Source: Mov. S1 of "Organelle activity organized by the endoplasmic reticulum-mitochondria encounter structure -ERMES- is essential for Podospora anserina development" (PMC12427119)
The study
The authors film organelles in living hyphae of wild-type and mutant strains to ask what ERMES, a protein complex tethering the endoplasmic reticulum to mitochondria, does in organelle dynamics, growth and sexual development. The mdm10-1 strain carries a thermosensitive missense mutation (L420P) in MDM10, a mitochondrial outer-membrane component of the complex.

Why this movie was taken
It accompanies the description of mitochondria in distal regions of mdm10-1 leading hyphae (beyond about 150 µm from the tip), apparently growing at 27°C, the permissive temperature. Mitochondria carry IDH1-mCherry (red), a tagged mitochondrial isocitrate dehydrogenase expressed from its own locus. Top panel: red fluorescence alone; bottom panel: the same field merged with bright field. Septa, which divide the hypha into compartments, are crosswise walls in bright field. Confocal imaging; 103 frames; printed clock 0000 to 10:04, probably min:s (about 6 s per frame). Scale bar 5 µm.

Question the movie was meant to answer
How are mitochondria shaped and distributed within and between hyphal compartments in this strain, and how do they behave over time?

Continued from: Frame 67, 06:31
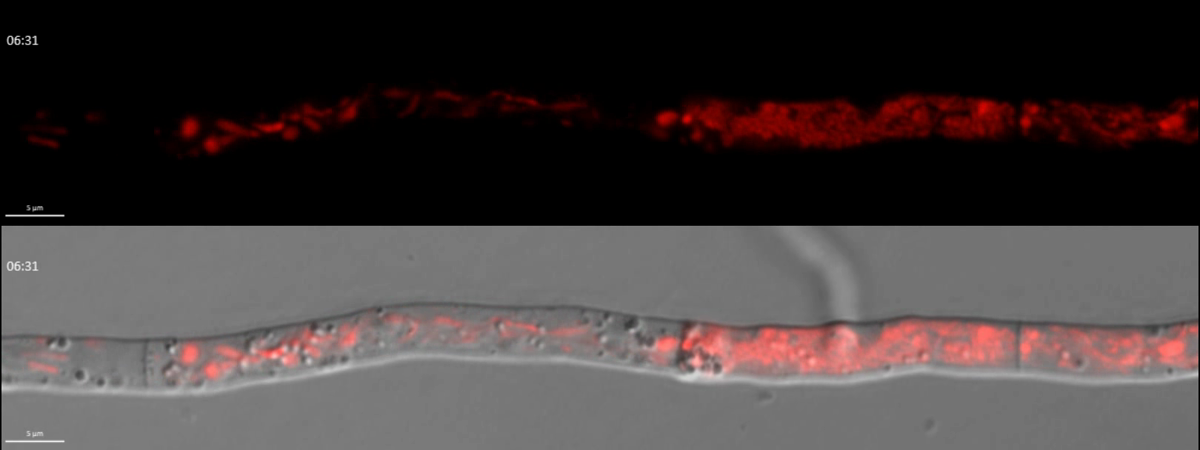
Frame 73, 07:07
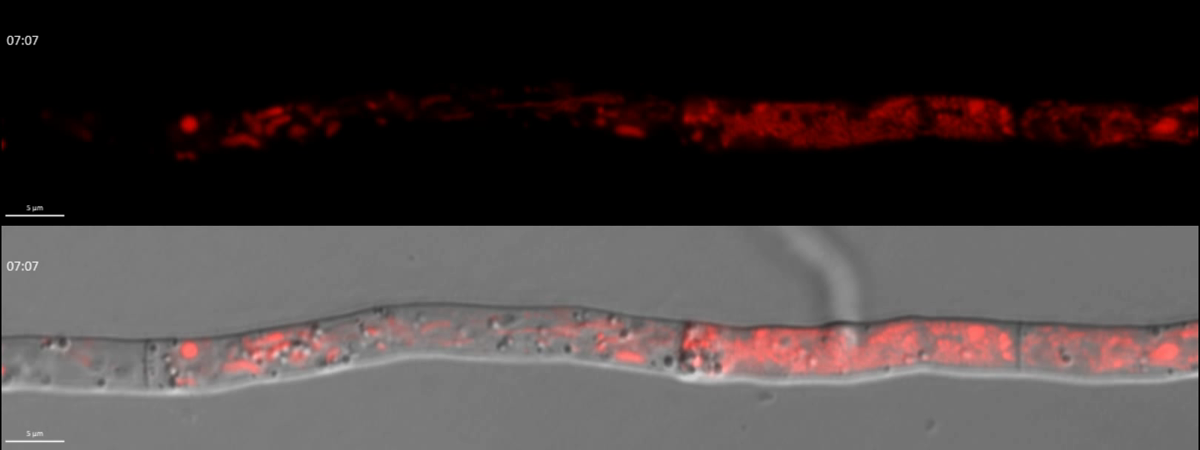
The sparse compartment gains mitochondria near the crowded septum and spreads them into a more continuous array. Label just inside the crowded side goes on falling, by about a tenth between 06:31 and 06:55, while label near the wall on the sparse side roughly doubles. The bright body that left the crowded side does not return, so the proposed crossing is strengthened, and more material may be following it; local rearrangement and focus could still contribute. The packed mass creeps a further 0.7 µm toward this septum. On the sparse side, the body beside the wall withdraws about 3–4 µm between 06:31 and 07:01, becoming a short rod, then nearly stops.

In mid-compartment, matrix-labelled threads align by 06:55 into a line roughly 10 µm long, then look like shorter rods by 07:01. Stretching followed by recoil or fission could do this, as could separate tubules sharing a track or leaving focus.

Beside the first septum, one swollen body, about 1.4 µm wide, persists almost in place. Its neighbour, briefly dimmer at its centre, is lost among irregular bodies by 06:49, and an elongated, bent element lies nearby at 07:07. Swelling is therefore not equally labile in neighbouring mitochondria, perhaps because some are anchored or disconnected.

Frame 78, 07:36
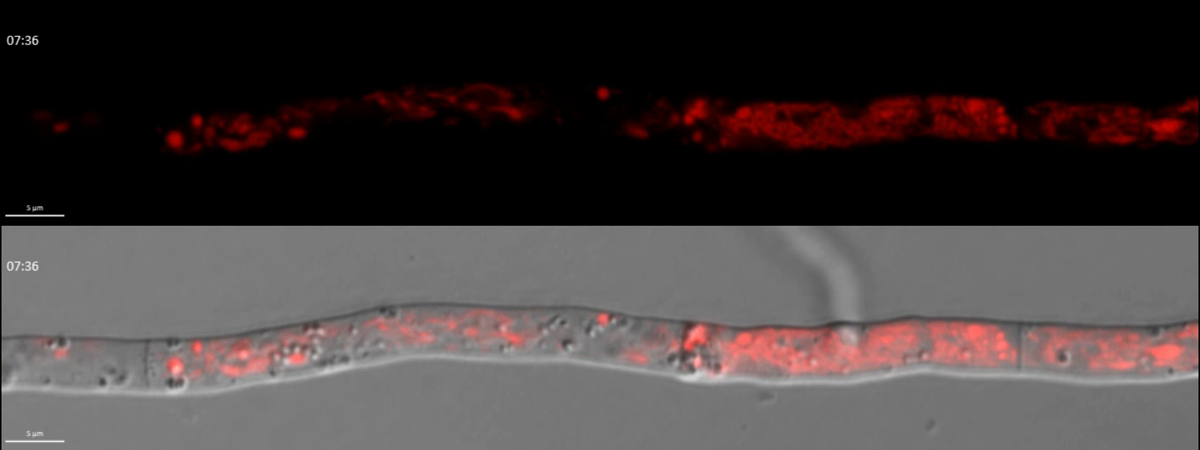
The sparse compartment's mitochondria split into two oppositely moving groups, so the fairly continuous array seen at 07:07 does not last. A compact, rounded body becomes distinct at 07:12 and moves about 4 µm toward the crowded septum, covering about 2 µm in the first 6 s and nearly stopping by 07:30. From 07:18, the mid-compartment strands instead move several micrometres toward the first septum and gather into a looped, tubular bundle, opening a gap behind them. Such opposing motion again argues against bulk flow here, although refractile granules shift beside the rounded body and could share its track or be caught in local flow. No thread visibly joins it to the bundle, so it may be a separate swollen mitochondrion.

Beside the first septum, the persistent swollen body remains round while shifting 1–2 µm toward that wall. It is therefore not rigidly anchored, which weakens anchoring as the reason for its stable shape.

At the crowded septum, labelled elements meet end to end across the wall at 07:30, as label just inside drops by about a tenth and rises outside. Another passage is likely, though not resolved. A rounded body within the packed mass moves about 1.5 µm toward this septum, with the mass creeping about 0.5 µm behind it.

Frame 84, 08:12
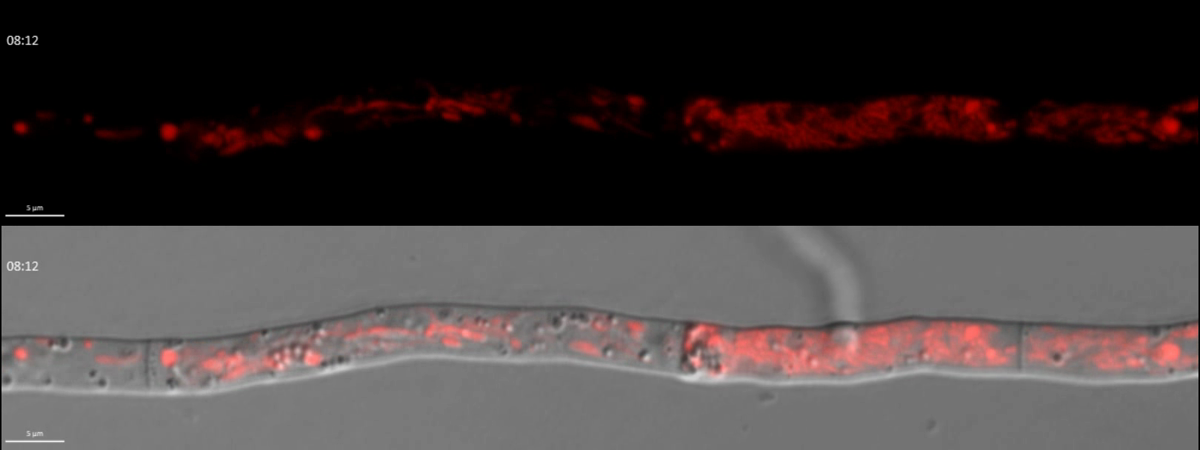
The sparse compartment's mitochondria close the gap that had split them, turning back toward the crowded septum and regaining a finer tubular array. The looped bundle stays near its position until about 07:54, then rods spread roughly 3–5 µm that way, and by 08:12 thin matrix-labelled strands again run back toward the first-septum cluster. Meanwhile a rod near the crowded septum moves about 4 µm the other way between 08:00 and 08:06, leaving a nearly mitochondrion-free strip. Transport thus still works in both directions, with pauses.

Swelling also continues. At the edge of the first-septum cluster, an oval body shifts about 3 µm by 07:42, then drifts partly back and appears round and larger by 08:00. Local matrix accumulation or fusion could explain this, as could a focus change. A large rounded body beyond the third septum, present since about 02:34, also persists, so densely filled regions contain long-lived swellings too.

Beyond the first septum, a curved tubule appears by 07:54, straightens and approaches the wall, opposite the persistent swollen body. Neither visibly crosses. In the crowded compartment, a rounded body is carried about 2 µm closer to the second septum as the whole mass creeps about 0.7 µm the same way, so it is moving slowly, not simply held.

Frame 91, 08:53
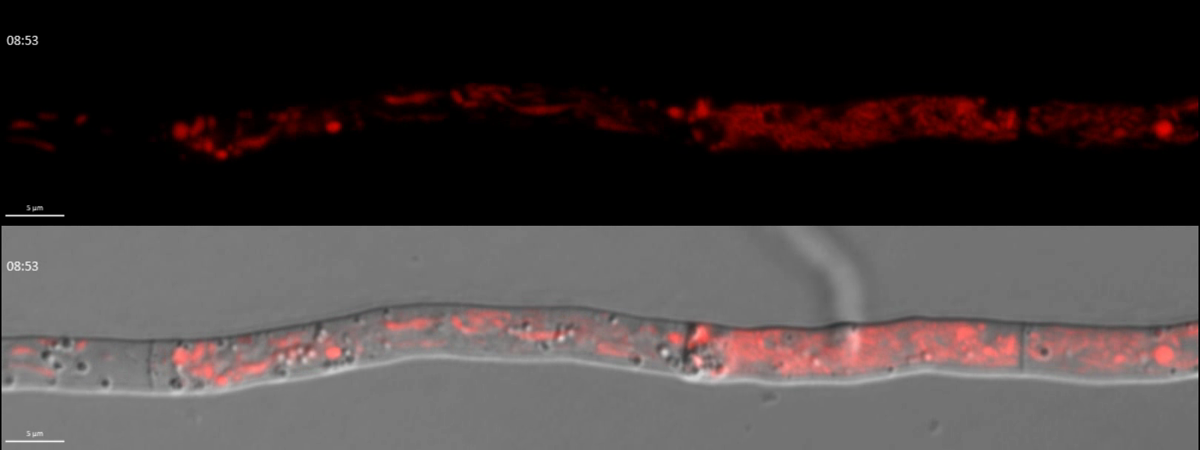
The sparse compartment's mitochondria stretch into their longest, thinnest array so far, then shorten and thicken again. A hooked element at 08:18 gives way to matrix-labelled strands by 08:24, and at 08:30 a wavy line about 16 µm long runs through mid-compartment, with fainter threads continuing toward the crowded septum. By 08:41–08:47 it reads as separate, thicker rods, and at 08:53 some rods lie in a small looped group. Stretching along the cytoskeleton followed by recoil or fission would explain this; so would separate tubules aligning and then dispersing, or leaving focus.

Swellings persist through this: the bead at the edge of the first-septum cluster stays compact while moving about 2 µm toward the crowded septum, so shape and motility are not tightly linked.

Another crossing into the sparse compartment is likely. The rounded body carried through the packed mass reaches the crowded septum by 08:41–08:47 and tapers against it. At 08:53 label just inside has fallen by nearly a fifth and a bright body lies opposite, with a matching rise on the sparse side. A smaller, dimmer body was already there at 08:47, so local movement may contribute. The packed mass creeps another 0.7 µm toward this septum.

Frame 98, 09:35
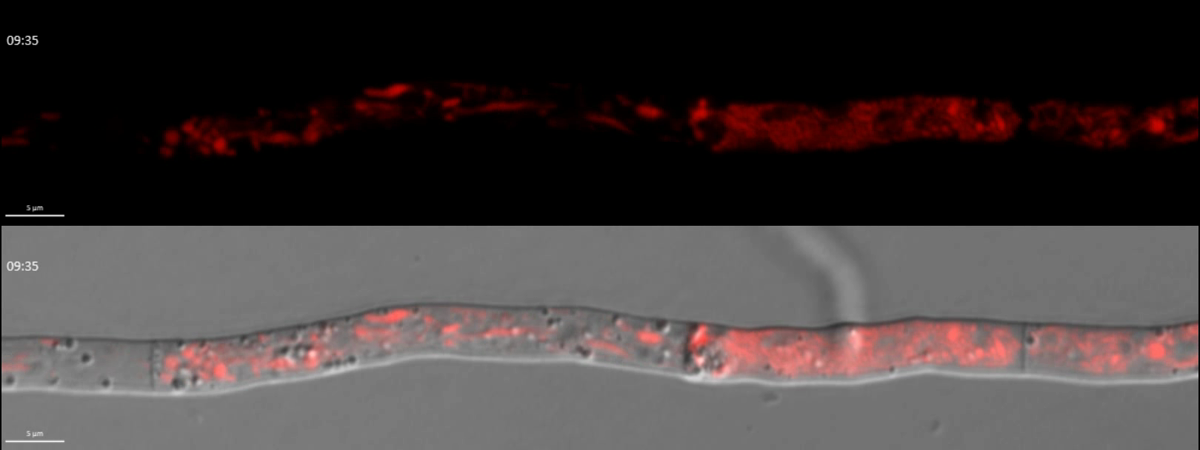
The long-lived swollen mitochondria of the sparse compartment now lose their round form. The bead at the edge of the first-septum cluster stays compact until 09:17, shifting only about 1 µm. By 09:23 a curved, matrix-labelled element occupies its place and appears to reach the mid-compartment rods. Matrix draining from a swelling into an attached tubule would explain this, as would fusion with a neighbour; loss from focus is possible. The persistent body beside the first septum is still distinct at 09:23, but only smaller, irregular bodies remain by 09:35. I earlier treated these shapes as stable; long-lived but probably reversible now fits better.

Tubular and thick forms still coexist: a rod about 4 µm long sits in mid-compartment, with finer strands toward the crowded septum.

At that septum, the sparse-side body moves off by about 2 µm between 09:05 and 09:29, while label just inside the crowded side stays at its new, lower level. This is what a completed crossing would leave behind, although it does not prove one. The packed mass nearly stops creeping in this interval, so its advance is intermittent.

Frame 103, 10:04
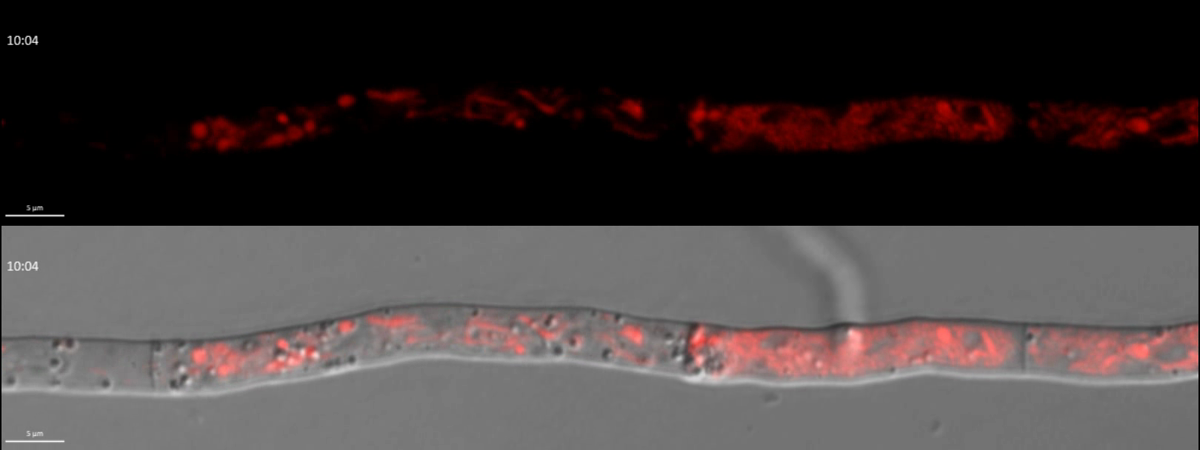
The sparse compartment's mitochondria keep switching between round and tubular forms to the end of the film. Beside the first septum, several distinct rounded bodies stand out again from 09:41. I read their loss at 09:35 too strongly: they may have rounded up again or come back into focus. They then shift about 2 µm from that wall, still compact.

A rod in mid-compartment hooks by 09:41, appears as a bright, compact body at 09:47, and gives way to a dimmer oval at 09:53 and an elongated element by 09:59. Recoil followed by stretching would explain this quick cycle, although turning end-on could mimic it. Near the crowded septum, a rounded body retreats about 1.5 µm and is lost among strands; by 10:04 a swelling with a curved tail lies about 5 µm from the wall.

The crowded compartment still holds far more mitochondria, but its mass has crept roughly 4–6 µm toward the second septum over ten minutes, and matrix label has fallen by about 40% there while rising slightly in the sparse compartment. Bleaching alone would lower both, so slow net transfer through the septum fits best, although focus may contribute. Exchange is slow and intermittent, not blocked. Without wild type here, mdm10-1 cannot be singled out as the cause.

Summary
Mitochondria in this distal hypha are unevenly shared between compartments that nevertheless exchange them slowly. In the roughly 45 µm compartment between the first two septa, and in the stretch before it, they are sparse, motile and variable in shape. Across the second septum IDH1-mCherry marks a packed mass. That mass is not fixed: relative to the wall it creeps about 4–6 µm toward the second septum between about 01:00 and 10:04, with pauses, and the dense mitochondria beyond the third septum move the same way.

Individual mitochondria very probably pass from dense to sparse: beads line up across the second septum (02:51–03:39), and a bright body vanishes inside as one appears opposite (06:25–06:31; again 08:47–08:53), each with matched loss and gain of label. A similar step occurs at the third septum (02:22–02:28). Passage is inferred, since the pore is not resolved and sampling is 6 s.

Sparse mitochondria alternate pauses with runs, including about 11 µm in 30 s (04:20–04:50). Neighbours moving oppositely (07:12–07:36) favour cytoskeletal transport there. Rounded bodies and thin tubules appear to interchange: a rod becomes a swelling with a tail (03:45–03:57), and a line about 16 µm long at 08:30 becomes thicker rods by 08:47. Changes of focus prevent a firm account of fusion and fission.

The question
Largely answered for this hypha. Within the sparse compartment, swollen bodies, rods and fine tubules coexist, cluster, spread and change shape (0000, 05:20, 07:36, 10:04; intermediate frames 03:57 and 08:30). The next compartment stays densely filled, but the step at the second septum weakens: the ratio of mean label, crowded to sparse, falls from about 5 to under 3. Sparse label stays level or rises slightly while both dense regions lose about 40%, mostly consistent with bleaching plus transfer; focus could contribute. The second and third septa are therefore probably open but slow to pass; no crossing was traced at the first. One mdm10-1 hypha, without wild type, cannot show that the mutation causes the shapes, the unevenness or the slow exchange.

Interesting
1. The packed mass and a granule beyond the third septum drift toward the sparse side over minutes. Slow cytoplasmic flow through the pores, perhaps driven by a pressure difference, could carry mitochondria while motors redistribute them beyond the septum; cytoskeletal pulling on the mass is an alternative. I am confident of the drift, less of its cause. Test with inert particles, photoactivation on one side and cytoskeletal inhibitors.

2. The refractile granules on the crowded side of the second septum thin out during the film, chiefly in the upper part of the cluster, though focus accounts for some of this. They may partly obstruct the pore or simply collect there; their identity is unknown. Test with Woronin-body and lipid-droplet markers and electron microscopy of the pore.

3. Some swellings form and dissolve on tubules within tens of seconds (03:39–03:57, 05:02–05:20), whereas others last minutes, including one beyond the third septum from about 02:34. Matrix may flow along a tubule under changing tension, or imaging stress may cause beading. I am moderately confident that shapes interchange. Test with faster three-dimensional imaging, outer-membrane markers, lower light doses and wild type.

